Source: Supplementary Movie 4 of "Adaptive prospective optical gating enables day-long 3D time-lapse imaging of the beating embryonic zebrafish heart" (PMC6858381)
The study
The authors develop a light sheet imaging method for the beating heart of live zebrafish embryos. Infrared brightfield images are analysed in real time to trigger each fluorescence exposure at one chosen phase of the heartbeat, so that the beat itself should not appear. They apply it to heart development, immune cells after injury and cell division.

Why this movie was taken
It tests the method during normal heart morphogenesis. One embryo, embedded in soft agarose at 23 °C, is filmed from 48 to 72 hours post-fertilisation (hpf), without injury or stopping the heart. The single greyscale channel is flk1:mCherry, which marks the endothelium lining blood vessels and heart chambers. Each frame is a maximum intensity projection of a z-stack (listed as 220 planes, 1 µm apart), so depth is flattened. Stacks are 300 s apart; the printed clock runs from 0h 5m to 23h 56m. Brightness was slightly corrected for bleaching. Scale bar 30 µm.

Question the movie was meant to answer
How do the shape, size and position of the endothelium-lined heart and vessels change, if at all, over this day?

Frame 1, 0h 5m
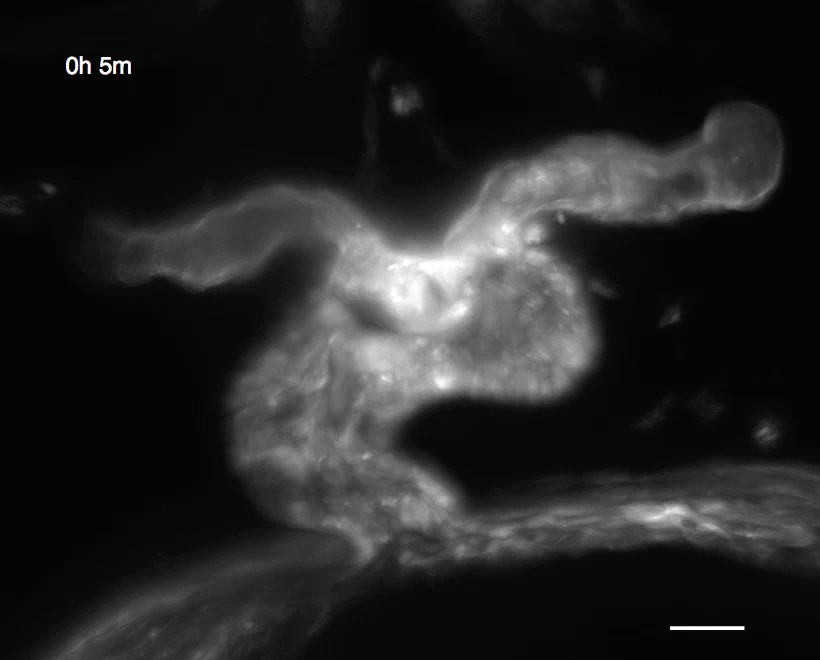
The embryonic heart is a two-chambered pump whose lining, the endocardium, is continuous with the vessel endothelium. flk1:mCherry marks this lining, leaving the surrounding heart muscle and the cardiac jelly between them unseen. Blood normally returns through the common cardinal veins over the yolk, enters the atrium, crosses the atrioventricular canal into the ventricle, and leaves through the outflow tract to the aortic arch arteries. Over this day, known remodelling includes tighter looping, chamber growth, early valve formation and the first ventricular trabeculae, all while the heart beats and blood flow stresses the endothelium. The movie asks how much of this shows as change in shape and position.

At about 48 hpf, the heart has already looped and its chambers have ballooned. The venous channels converge on the atrium, a narrower, brighter neck, probably the atrioventricular canal, joins it to the rounded ventricle, and a bright junction, probably the outflow tract and ventral aorta, feeds two arch vessels running to either side. The brightness there could reflect dense endothelium or layers overlapping in projection. The ventricular lining has a fairly smooth outer contour, with no clear trabecular network, although its mottled surface cannot exclude early ridges. Chamber outlines represent one beat phase, so later size differences should mainly reflect growth or remodelling.

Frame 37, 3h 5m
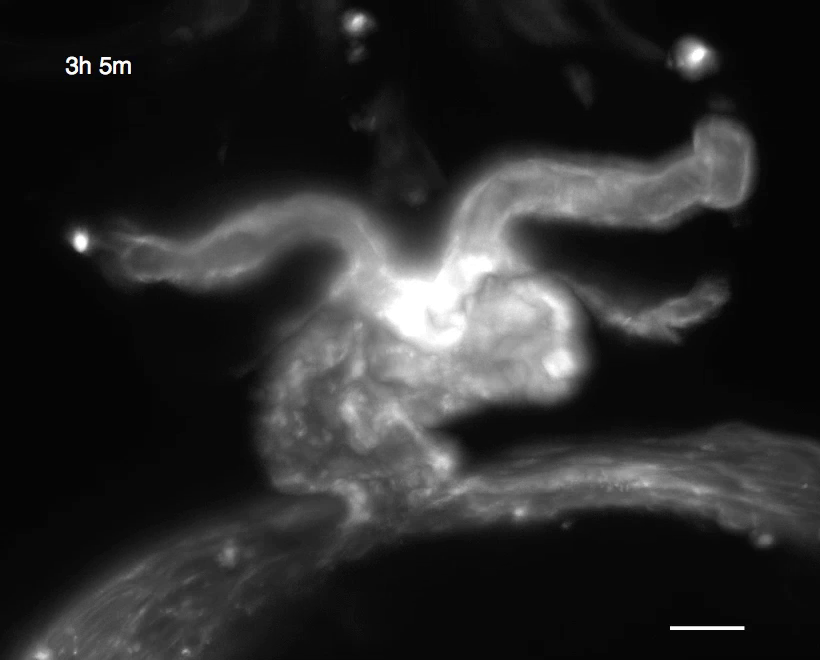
The looped heart is compacting: in projection it narrows by about a tenth in the first 1.5 h, and its venous pole moves toward the outflow region, shortening the atrium and narrowing the cleft beneath the ventricle, mostly after the first hour. This could reflect tighter looping, though the yolk veins rise with it, so yolk or body movement may contribute. The ventricle does not enlarge. Its lining looks less speckled, with a brighter edge along the outer curvature and, from about 2h 45m, a discrete bright spot there, perhaps one endocardial cell or a cell attached to it; no trabecular ridges are clear.

Beside the ventricle, endothelial cells have assembled a new strand. By about 0h 30m a short process from the outflow side and a separate cell link up, and the joined strand then lengthens with an irregular tip. This fits a new arch artery: in zebrafish, posterior arch arteries gather from clustered precursors, sprout around 48 hpf and form tubes by about 60 hpf (PMC10114070). Its source vessel is hidden, and it cannot be said to carry flow. A fainter strand emerges beside the atrium by about 2h 30m. The arch vessels narrow slightly, mainly the ventricle-side one. Bright isolated cells change position around the vessels, probably migratory, but their identity is unknown.

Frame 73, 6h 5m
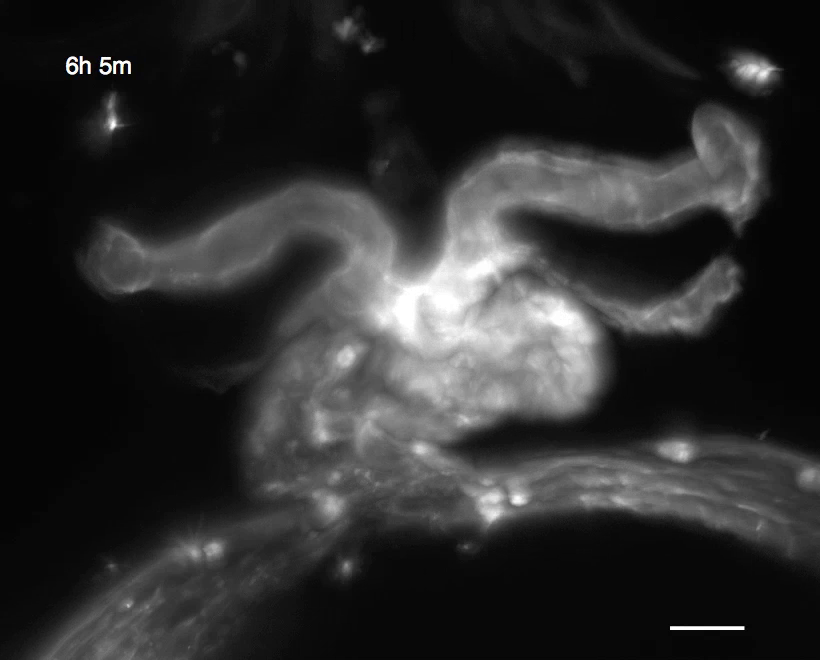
The heart now broadens sideways as its chambers settle against the yolk. The ventricle's outer wall moves out steadily, about 10 µm over these three hours, while the atrium's outer margin moves about 7 µm the opposite way, so simple drift is unlikely. Growth, chamber rotation and a small change in captured beat phase all remain possible. Along the outer curvature, bright spots in the ventricular lining shift and come and go, and the lining becomes more unevenly folded or patterned. In zebrafish generally, trabeculation begins around 60 hpf, so at 54 hpf this texture, seen in projection, does not prove ridges.

The side strand shifts from elongating to thickening. Its far end becomes a broad, outlined pocket by about 4h 35m, suggesting an opening lumen, then turns irregular again while advancing little. A small pointed process appears on the arch vessel's outer end, facing the strand tip; the two may be preparing to join, but a gap remains. The fainter strand beside the atrium lengthens, supporting a paired vessel.

The arch vessels show no further clear narrowing. Bright cells come and go along the yolk veins, though one near the ventricle largely stays put.

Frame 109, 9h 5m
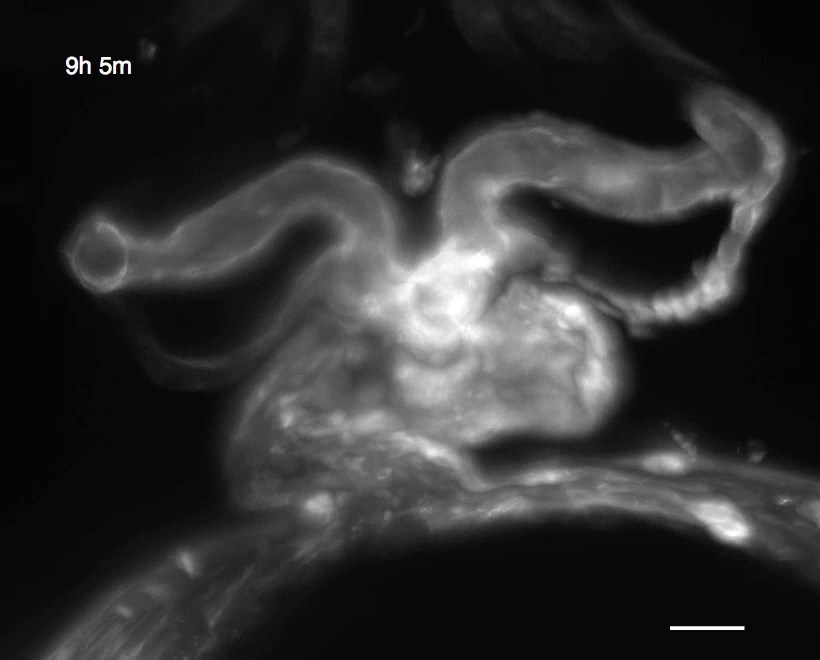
The side strand has joined the arch vessel, closing a loop between the outflow region and the arch's outer end. The arch's pointed process and the strand tip first touch through a very thin bridge at about 6h 30m, while a motile cell passes beside them; the bridge thickens steadily from about 7h and is a broad neck by 8h 15m. This fits anastomosis, in which endothelial cells make contact, form junctions and later connect their lumens; flow is not shown. Once joined, the strand narrows and brightens from about 8h 40m and looks corrugated by 9h, perhaps wrinkled wall, or pulsing between z-planes now that it is tied to a beating circuit, which would be imperfectly frozen motion. Beside the atrium, the fainter strand closes a similar loop by about 8h 20m, supporting a paired, probably arterial vessel.

The heart continues to widen modestly, with atrium and ventricle each moving about 6 µm in opposite directions, and both arches begin to rise slowly away from the heart. Dark pits and folds deepen along the ventricle's outer curvature, strengthening but not proving the case for early trabeculation. A rounded, ring-like endothelial profile emerges at the outflow junction, perhaps the outflow tract turning end-on.

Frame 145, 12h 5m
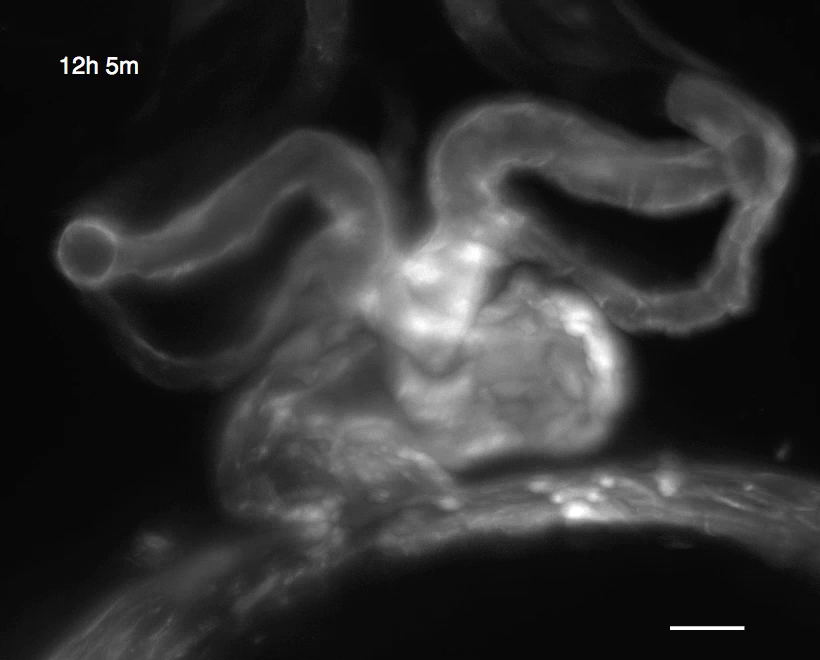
The newly joined side vessel is maturing into an open tube. Its corrugated wall persists to about 10h 5m, smooths unevenly, and by 12h 5m becomes two continuous margins around a darker, wider interior reaching the arch junction. In angiogenesis generally, lumen expansion after anastomosis involves blood pressure and endothelial rearrangement; both may act here, probably turning the loop into a second route out of the heart. The fading ridges fit either a wall stretched taut by filling or less pulsing between z-planes once blood can pass through, but flow itself remains unseen. The paired loop beside the atrium gains a clearer outer wall but stays faint.

The ventricle barely widens, so its earlier bulging has slowed. Its lining instead develops curved dark furrows across the face from about 10h 35m, and a thick bright band along the outer curvature; both fit early trabeculation, though folded endocardium could look similar. The arches rise slightly away from the heart. Bright cells along the yolk veins keep changing position, suggesting motile or circulating cells.

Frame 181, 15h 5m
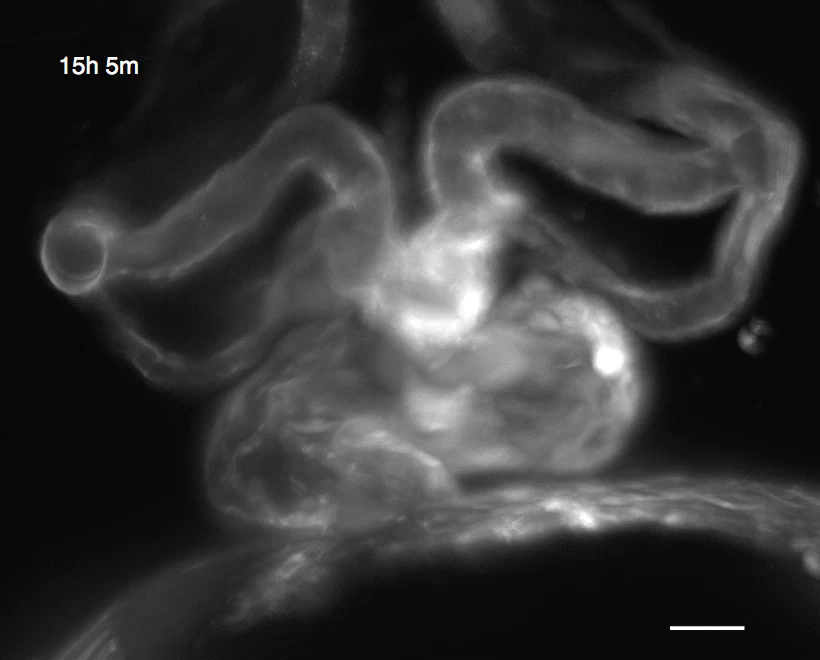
The heart resumes widening while a very bright endothelial-marker-positive body lodges on the ventricle's outer curvature. The body is absent at 12h 30m and fully bright at 12h 35m, shifts about 9 µm away from the outflow end within the first half hour, then stays put as a compact, round, roughly 11 µm body. Appearing complete within one five-minute interval, it is more likely an arriving cell that attached than a resident cell slowly brightening or rounding up. In zebrafish, rounded blood stem and progenitor cells settle on the endocardium from about 56 hpf, two-thirds of them on this outer curvature, and many come from the dorsal aorta's endothelium (PMC11366026); this body may be one, still carrying the endothelial marker. An immune cell or a rearranging or dying endocardial cell is not excluded. Nearby, dark pockets bounded by bright ridges sharpen toward the apex, strengthening the case for early trabeculae.

The ventricular wall moves out about 8 µm, more than in the previous three hours, and the atrium about 6 µm the other way; the atrial lining reads more clearly as a smooth, thin-walled sac, probably from filling and growth. The joined side vessel loses its corrugation and widens slightly, consistent with an expanded lumen. On the atrial side, the vessel seen end-on enlarges and moves outward, and its loop wall gains contrast. Both arches keep rising away from the heart, perhaps through pharyngeal growth.

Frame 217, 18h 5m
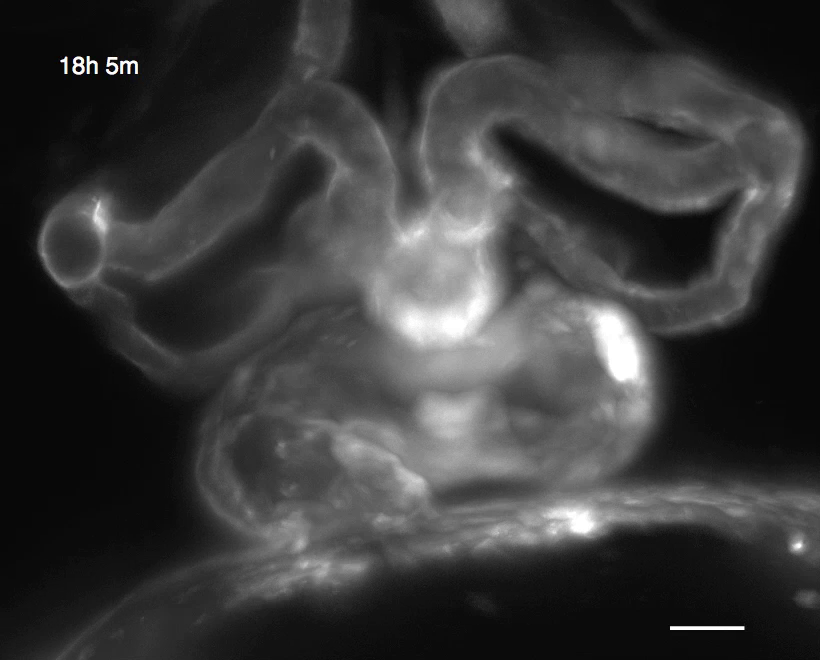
The ventricle's outer curvature is gathering more strongly endothelial-marker-positive material. The bright body stays in place, with a fine thread pointing inward from its flank for much of the interval. A second body brightens about one cell diameter away, on its outflow side, from about 16h 45m, and by 18h 5m the two form one elongated mass along the wall. A second attached blood progenitor or immune cell, division, an endocardial cell bunching up, or folded lining overlapping in projection all remain possible. The first body's five-hour stay fits stable attachment better than a cell carried in the blood, which would have been swept on, but does not identify it. The pockets near the apex fade as the ventricular interior darkens, so they are weaker evidence for trabeculae than the last note suggested.

The outflow junction resolves into a cup with a bright rim and dimmer centre, probably a wall around an opening lumen. The arches rise steadily while the cup's base barely moves, stretching their connecting limbs. Both chambers bulge farther outward, the ventricle by about 6 µm, and the atrial cavity looks clearer. The joined side vessel remains open and stable.

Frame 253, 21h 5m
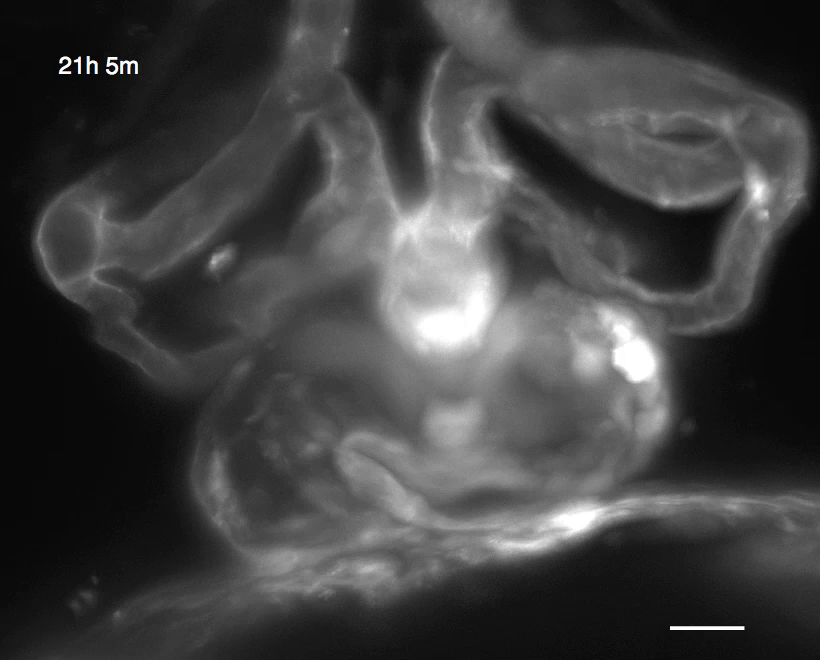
Along the ventricle's outer curvature, the strongly marked bodies are moving and regrouping. The elongated mass separates into rounded lobes by 18h 35m. Dimmer bodies then come and go beside the brightest one: from about 19h one appears on its apex side, shifts toward the apex and inward by 20h 5m, and is no longer separate by 20h 45m; another lies deeper in the ventricle from 20h 55m and moves farther from the wall. Cell-sized bodies changing place within tens of minutes, while the brightest stays put, fit cells attached to the lining, such as blood progenitors or immune cells, better than the lining itself folding; identities cannot be followed reliably at this sampling, and fragments remain possible. The marker alone does not show trabeculae.

Beside the atrium, a speckled flap facing the ventricle sharpens from about 19h into a smooth, hooked fold. It forms the upper edge of the lower atrial lobe that has lain against the yolk veins since the start, so it may be a fold near the venous inlet or atrial floor as readily as lining near the atrioventricular canal; nothing shows a valve leaflet.

The arches keep rising, drawing their limbs straighter and the outflow cup narrower and taller. On the ventricle side, the gap between the two arch vessels shrinks while both stay open. Bright, granular cells turn up briefly along the arches, suggesting motile cells of unknown type.

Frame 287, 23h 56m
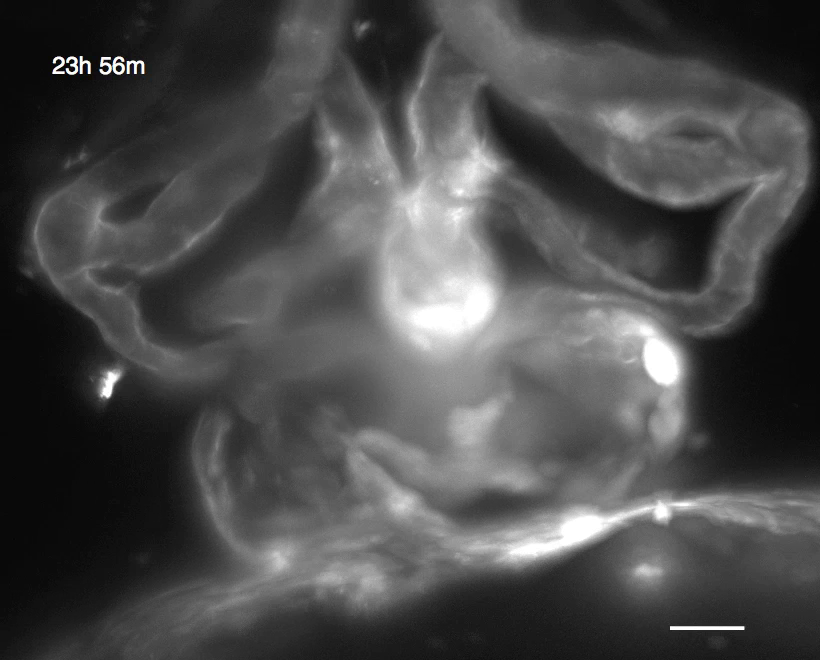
Along the ventricle's outer curvature, the strongly marked bodies consolidate again. The innermost dim body drifts farther inward, blurs at 21h 15m and has all but gone by 21h 20m, as a loosely attached cell would if it let go or moved out of focus. The chain becomes one mass with a tail toward the outflow end; fine threads reach inward near the tail, which fades by 23h 56m, leaving a compact oval body. Threads and regathering favour living attached cells or endocardium over simple fragmentation, though debris being engulfed remains possible. The ventricular wall moves out about 8 µm.

Deeper inside, the notched patch of marked lining between the chambers extends an arm into the ventricle by 23h 25m, perhaps a fold near the atrioventricular canal or a trabecular strand. The atrium's hooked fold straightens gradually into a pointed wedge. Doubled atrial contours at 21h 50m and 21h 55m, and fainter ones up to 22h 50m, are lapses in phase lock, not new walls; at 23h 38m one incomplete stack drops the deeper arch vessels for a single frame.

On the atrial side, the gap between arch limbs opens gradually from before 23h, and the end-on profile softens without any jump in vessel or atrial position, so continued vessel growth or slow tilting explains it. A motile bright cell approaches the atrium's outer margin from 21h 20m, and two bright spots overlie the chamber by 22h 20m.

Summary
The endocardium lines a beating two-chambered pump and joins the vessel endothelium. Blood normally runs from the yolk veins through atrium and ventricle to the outflow tract and arch arteries. At 0h 5m the heart is already looped, with one arch pair prominent. It first compacts, narrowing by about a tenth, then from about 3h its chambers bulge apart, so the atrium, at first nearer the yolk, comes to lie beside the ventricle. Next to the ventricle, endothelial cells link into a strand by 0h 30m, which touches an arch process at about 6h 30m, is broadly joined by 8h 15m and becomes an apparently open tube by 12h 5m. A similar loop closes on the atrial side by about 8h 20m. From about 7h the arches rise away from the heart, and by 18h 5m the outflow tract forms a cup, which then narrows and lengthens. Ventricular lining becomes folded, and strongly marked bodies gather on its outer curvature from 12h 35m. Flow, muscle and valve function are not shown.

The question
The movie answers partly: clearly for vessel layout, less so for chamber size. Comparing 0h 5m and 23h 56m, the projected heart widens by roughly a third, its chambers come to lie side by side, and the arches separate from a nearly stationary outflow base. New loops connect to the arches on both sides by 12h 5m. Widening is gradual, pauses in the ventricle between about 9h and 12h, and goes in opposite directions in the two chambers. The paper's 3D rendering of the same embryo also shows both chambers swelling until they press together, so growth is likely, though chamber volume was not measured here. Trabeculae and valve leaflets are suggested, not established. Phase lock lapses briefly in the atrium at 21h 50m to 22h 50m, and one stack at 23h 38m is incomplete; neither is a change in the heart.

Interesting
First, the ventricle-side loop forms when two endothelial processes meet and join, and its wall becomes corrugated about two hours later, then smooths. Anastomosis is well supported; that the corrugation is the new vessel pulsing, and that blood pressure smooths it, are guesses. Tracer beads or labelled red cells would time first flow, and briefly slowing the heart would test pressure.

Second, a strongly marked body appears on the ventricle's outer curvature within five minutes at 12h 35m; it and later ones stay, regroup and extend threads until 23h 56m. Zebrafish blood stem and progenitor cells are known to attach to the endocardium at this stage and mostly in this place (PMC11366026), so this is my leading guess; immune cells, rearranging endocardium or dying cells remain possible. A blood-progenitor reporter, a macrophage reporter and a cell-death dye, followed in unprojected stacks, would distinguish them.

Third, the marked venous sheet over the yolk beside the ventricle broadens in projection to about 40 µm by 7h, then thins to about 15 µm by 19h. Common cardinal veins generally narrow as they remodel, so this may be regression. Confidence is moderate, since an edge-on yolk surface would look similar. Cross-sections of each stack and endothelial cell counts would test it.

